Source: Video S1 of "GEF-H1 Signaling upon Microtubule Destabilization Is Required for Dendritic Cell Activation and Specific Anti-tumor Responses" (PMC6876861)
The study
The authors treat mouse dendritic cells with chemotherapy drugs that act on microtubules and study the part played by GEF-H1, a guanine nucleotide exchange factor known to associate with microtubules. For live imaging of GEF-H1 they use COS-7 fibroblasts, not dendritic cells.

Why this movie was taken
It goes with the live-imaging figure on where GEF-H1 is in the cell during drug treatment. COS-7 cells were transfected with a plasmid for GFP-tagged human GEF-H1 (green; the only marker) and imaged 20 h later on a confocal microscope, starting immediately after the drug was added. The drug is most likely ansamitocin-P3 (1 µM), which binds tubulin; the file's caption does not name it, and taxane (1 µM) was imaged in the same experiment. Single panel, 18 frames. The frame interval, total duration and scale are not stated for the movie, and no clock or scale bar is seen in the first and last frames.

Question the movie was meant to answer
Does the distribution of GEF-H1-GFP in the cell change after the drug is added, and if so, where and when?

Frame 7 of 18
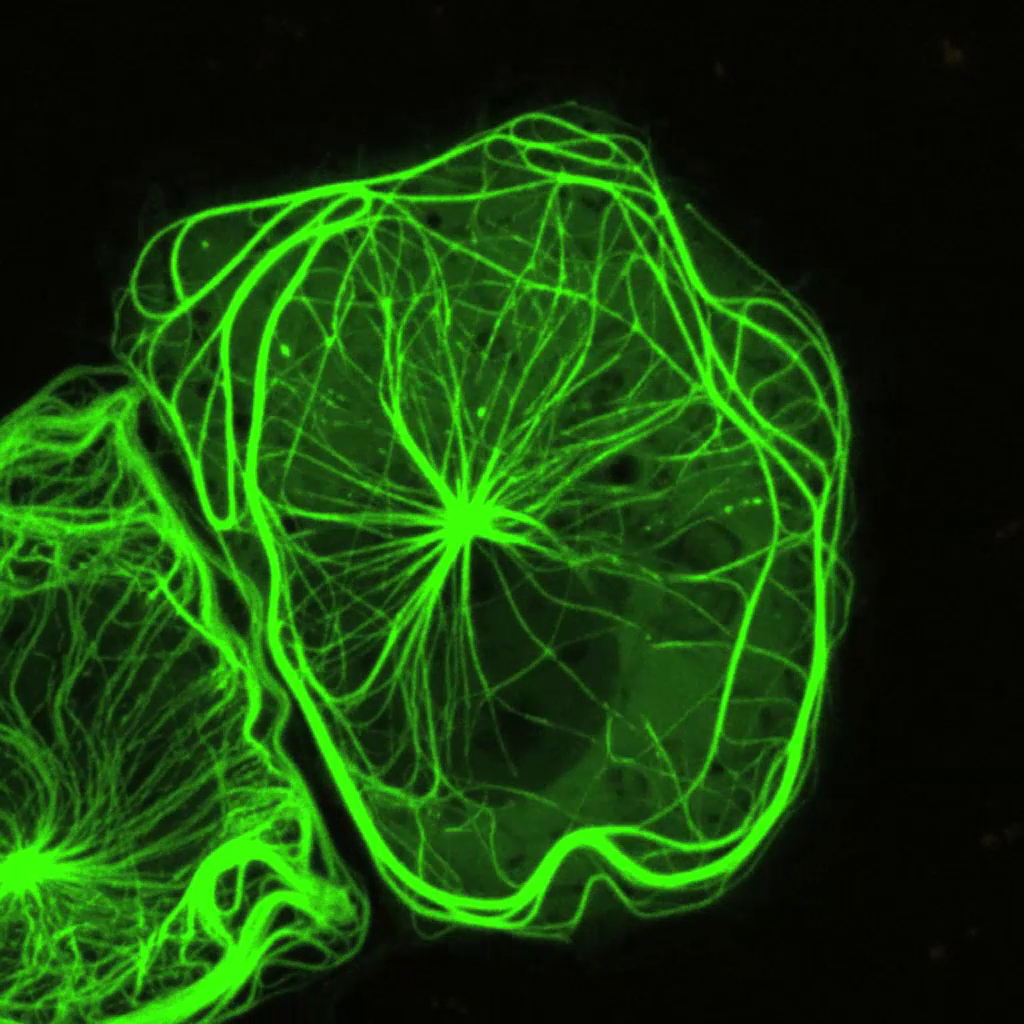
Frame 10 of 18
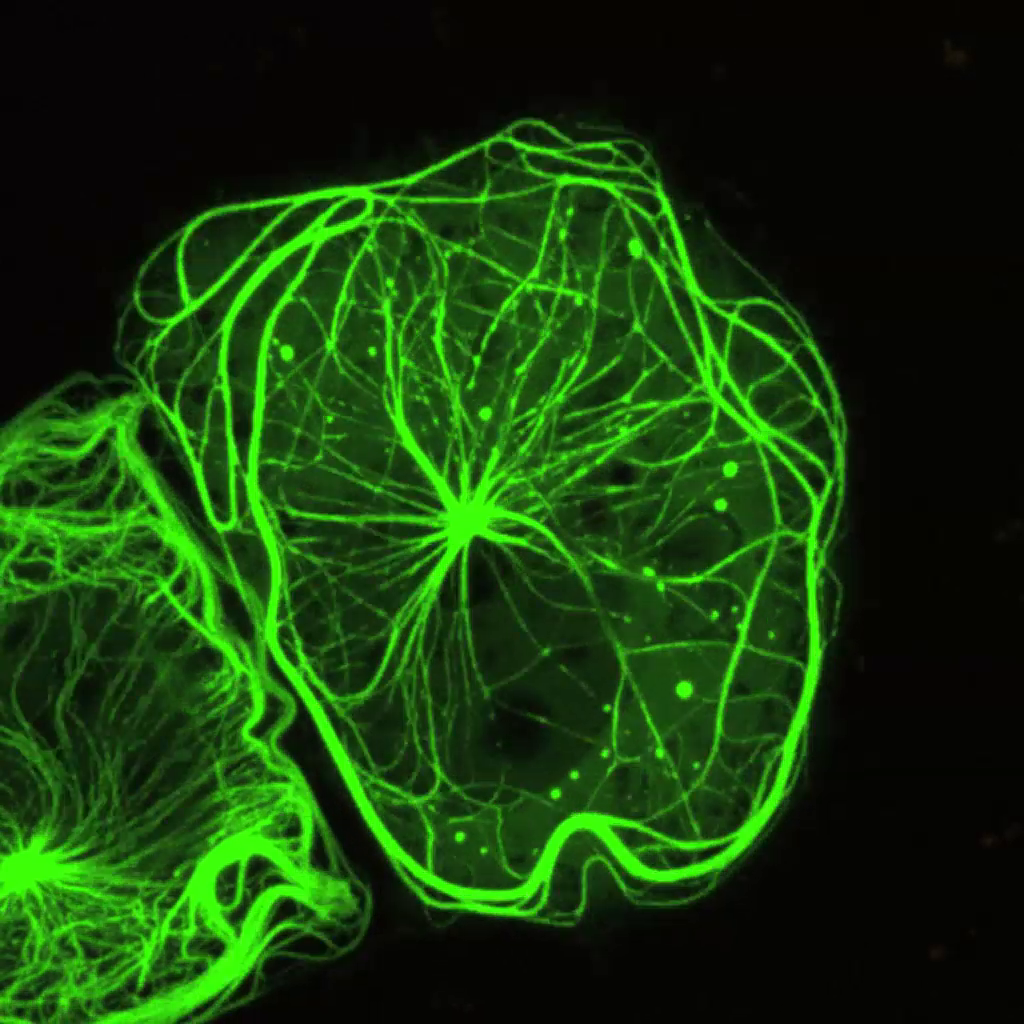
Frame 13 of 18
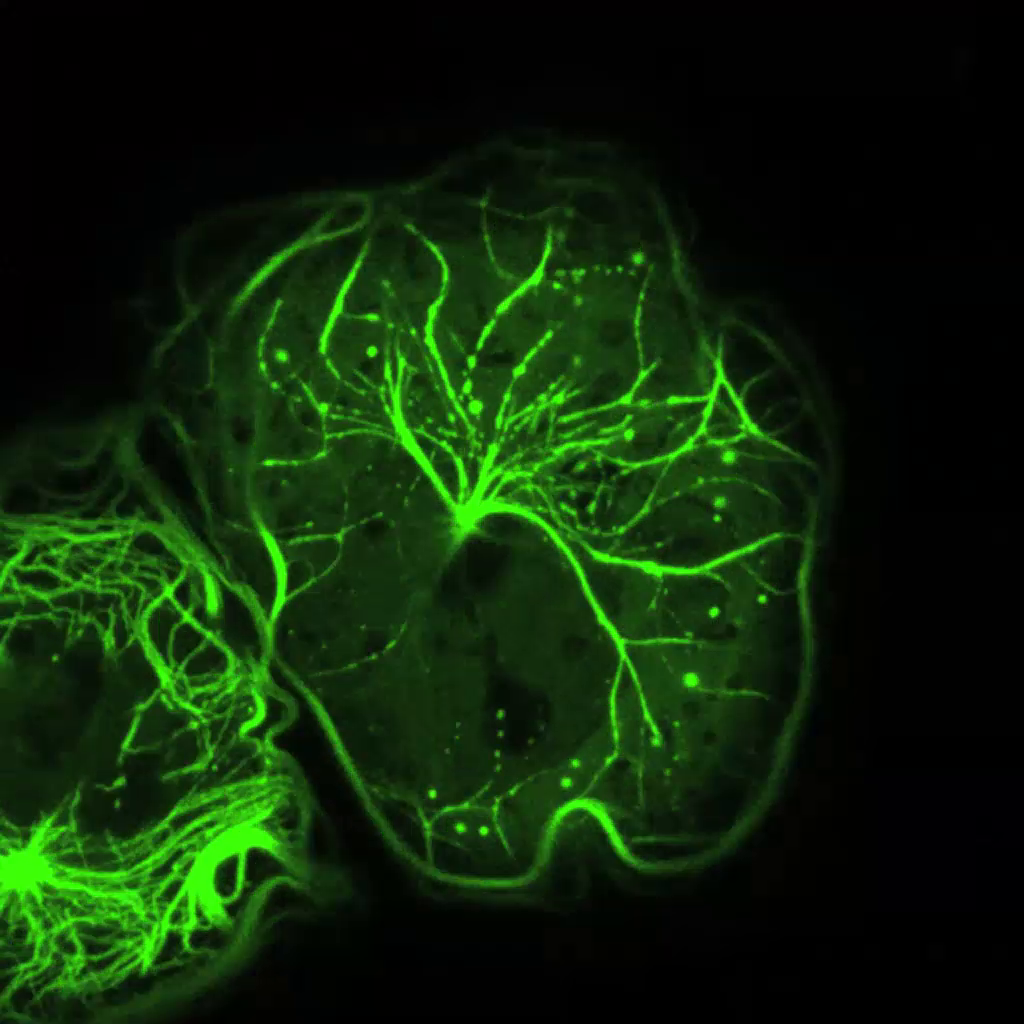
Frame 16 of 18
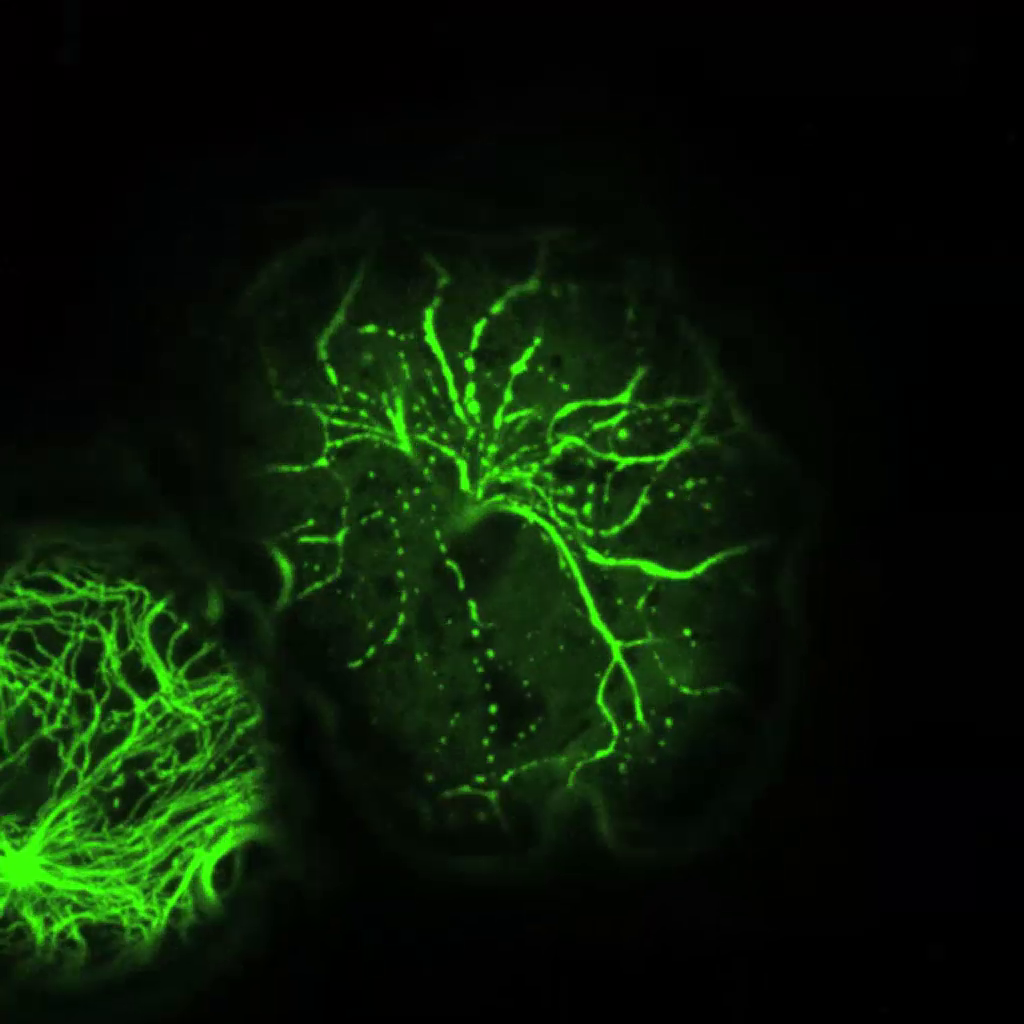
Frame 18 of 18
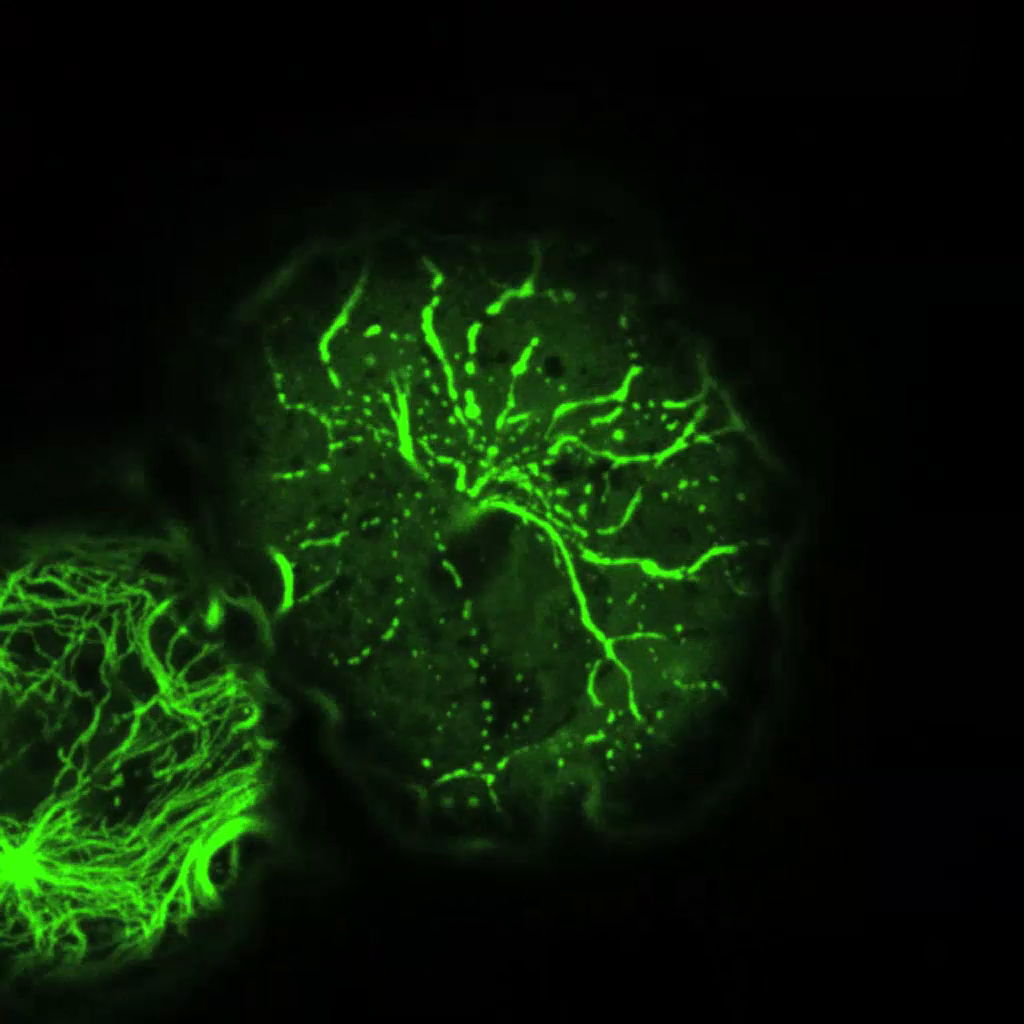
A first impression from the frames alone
GEF-H1 tracks resolve into rows of fairly regular dots, as if a fluid coat were breaking into droplets. Seen: a faint, thin arc at frame 13 becomes a row of dots and dashes by frames 15-16 that stay aligned to the end, and thicker strands above the aster develop knots and pinches. Established: shrinkage from a free plus end alone would shorten a track rather than divide it along its length, and the condensing microtubule protein TPX2 has been shown in vitro to bead into regularly spaced droplets on microtubules. Inference: overexpressed GEF-H1 may bead in the same way, either on intact polymer or as the polymer is lost. Multi-site severing or breakage would also give aligned pieces. The rising focus sharpens the pattern but does not readily explain dots that hold their places in frames 16-18.

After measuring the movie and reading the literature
A drug-treated cell's microtubule coat turns to beads
In one cell given a drug that most likely breaks down microtubules, a fluorescent signalling protein that coats them did not simply fade: its tracks became rows of dots and round bodies, as if the coat were beading, although breakage of the tracks themselves would look much the same.

First the limits: this is one cell, tubulin was not imaged, no bleaching test exists, and the drug is inferred from the match to Fig. 2A. Whether the beads are liquid, and whether polymer crosses the gaps, is untested.

GEF-H1 is a Rho activator held on microtubules, and the source paper treats its loss from them as release. In this cell much of it does not simply disperse: labelled tracks turn into beads.

The reader's dots are there. The arc beside the nucleus shows six beads in each frame from 14 to 18, with gaps near background. Across the cell centre, 116 of 139 fragments in frame 16 have a partner within 6 px in frame 17, against 21 for mirrored positions, and compact fragments triple from frame 13 to 18 while segmented area barely changes. Focus rises, and the track over the nucleus is already dotted when it comes into focus, so its conversion is not witnessed. Focus alone would not keep beads through several planes, and the neighbouring cell in the same slices stays a connected network. That cell may express a different amount of GEF-H1, so it controls for optics, not biology.

The process starts earlier than reported. Strands above the aster are knotted from frame 9; on the one strand measured, gaps deepen as a bead brightens. From frames 7-9 round bodies appear, growing in 10 of 10 tracked steps from frame 8 to 10, with mixed results later, and reaching about 2.6 um. One pair of spots seems to merge and round up. This is the best evidence for a condensed phase, and it rests on a single event.

Several measurements go the other way. Spacing is no more even than random breakage with loss of short pieces would give (p 0.22-0.37). Bead mass does not follow the track length drained, and the rise of spacing with bead width at frame 16 is out of order by frame 18. Late pieces shorten and dim without widening, as depolymerization would predict. I favour beading of the coat during polymer loss (about 45%) only narrowly over pure multi-site breakage (about 38%); different tracks may differ.

Fig. 2A shows some of these dots under arrowheads labelled 'GEF-H1 delocalization', but the text reports only release; Fig. S2 has no live imaging. TPX2 beading in vitro is the nearest precedent; what is left as new is GEF-H1 in a living cell. Strong overexpression of GEF-H1 can impose its own lattice state, so this may be an overexpression effect.

Two-colour imaging of tubulin and GEF-H1, with bleaching of single beads, at low expression, would decide.

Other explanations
1. Multi-site breakage or severing of coated bundles, pieces then shrinking, with no fluid behaviour (about 38%). For: simulated breakage reproduces the spacing CV; f16-18 pieces shorten at constant width and lose mass. Against: growing round bodies up to 2.6 um, one apparent fusion, and one strand whose gaps deepen as its bead brightens. It may be true of the thin rows even if the round bodies are condensates.
2. Dots are vesicles, autophagosomes or other cargo lined up on tracks (about 10%). For: no second marker. Against: dashes and dots replace the track itself and the gaps go dark.
3. Focus: one plane cutting wavy continuous filaments (about 5% as sole cause). For: focus rises f12-13 and f15-16. Against: beads persist f14-18 in changing planes; the neighbour in the same slices stays connected (3.7-4.5 fragments per 1000 px in f16-18, against 5.6-6.5 in the main cell and about 15 over its nucleus). No clean return to an earlier plane exists to settle it.
4. Display clipping or video compression (about 2%). Arc and nuclear beads are below clipping and reproduce across frames.

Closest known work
Nearest opened: PMC6959270 (passages). TPX2 coats microtubules evenly in vitro, then beads into condensates that fuse; the authors suggest Rayleigh instability. Same: coat to beads along a microtubule. Differs: purified, another protein, tubulin imaged, and their TPX2-coated microtubules resisted depolymerization. Left as new: a GEF-H1 coat beading in a living cell during drug-induced microtubule loss, as seen in one cell.
PMC13751295 (opened): GEF-H1 reads lattice compaction; strong overexpression can impose its preferred lattice and mask taxane release. Supports overexpression as a caveat. Searches for condensate, droplet or puncta gave no such passage.
PMC7399486 (opened): nocodazole releases GEF-H1 to the cytoplasm in MDA-MB-231 cells by immunofluorescence; no beads in passages read.
PMC11519374 (opened): GEF-H1 release without microtubule loss; no puncta passage found.
PMC12661437 (opened): EB1/EB3 condensates; its reference list names a 2021 PLoS One paper on overexpressed CLIP-170 forming a condensate-like superstructure (not opened).
PMC10367440 (abstract only): MAP65/PRC1 condensates in vitro.

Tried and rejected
Focus as sole cause: rejected by beads persisting across planes and the connected neighbour, with the limit that no clean return to an earlier plane exists. Regular spacing as proof of a fluid instability: rejected; random breakage with loss of short pieces gives the same CV. Bead mass against drained track length: no consistent relation, weak test with few beads. Rounding at constant mass in f16-18: not found. Fusion mass balance: not possible because of clipping and growth (masses about 7,000 for two spots, 21,900 for the merged body). Automatic merge count: none listed, but it missed the visible case, so not counted as a null. Growth of bodies: 10 of 10 steps f8-10, mixed later; threshold area depends on brightness and focus. Bead positions in rows were seeded by hand and refined to local maxima.

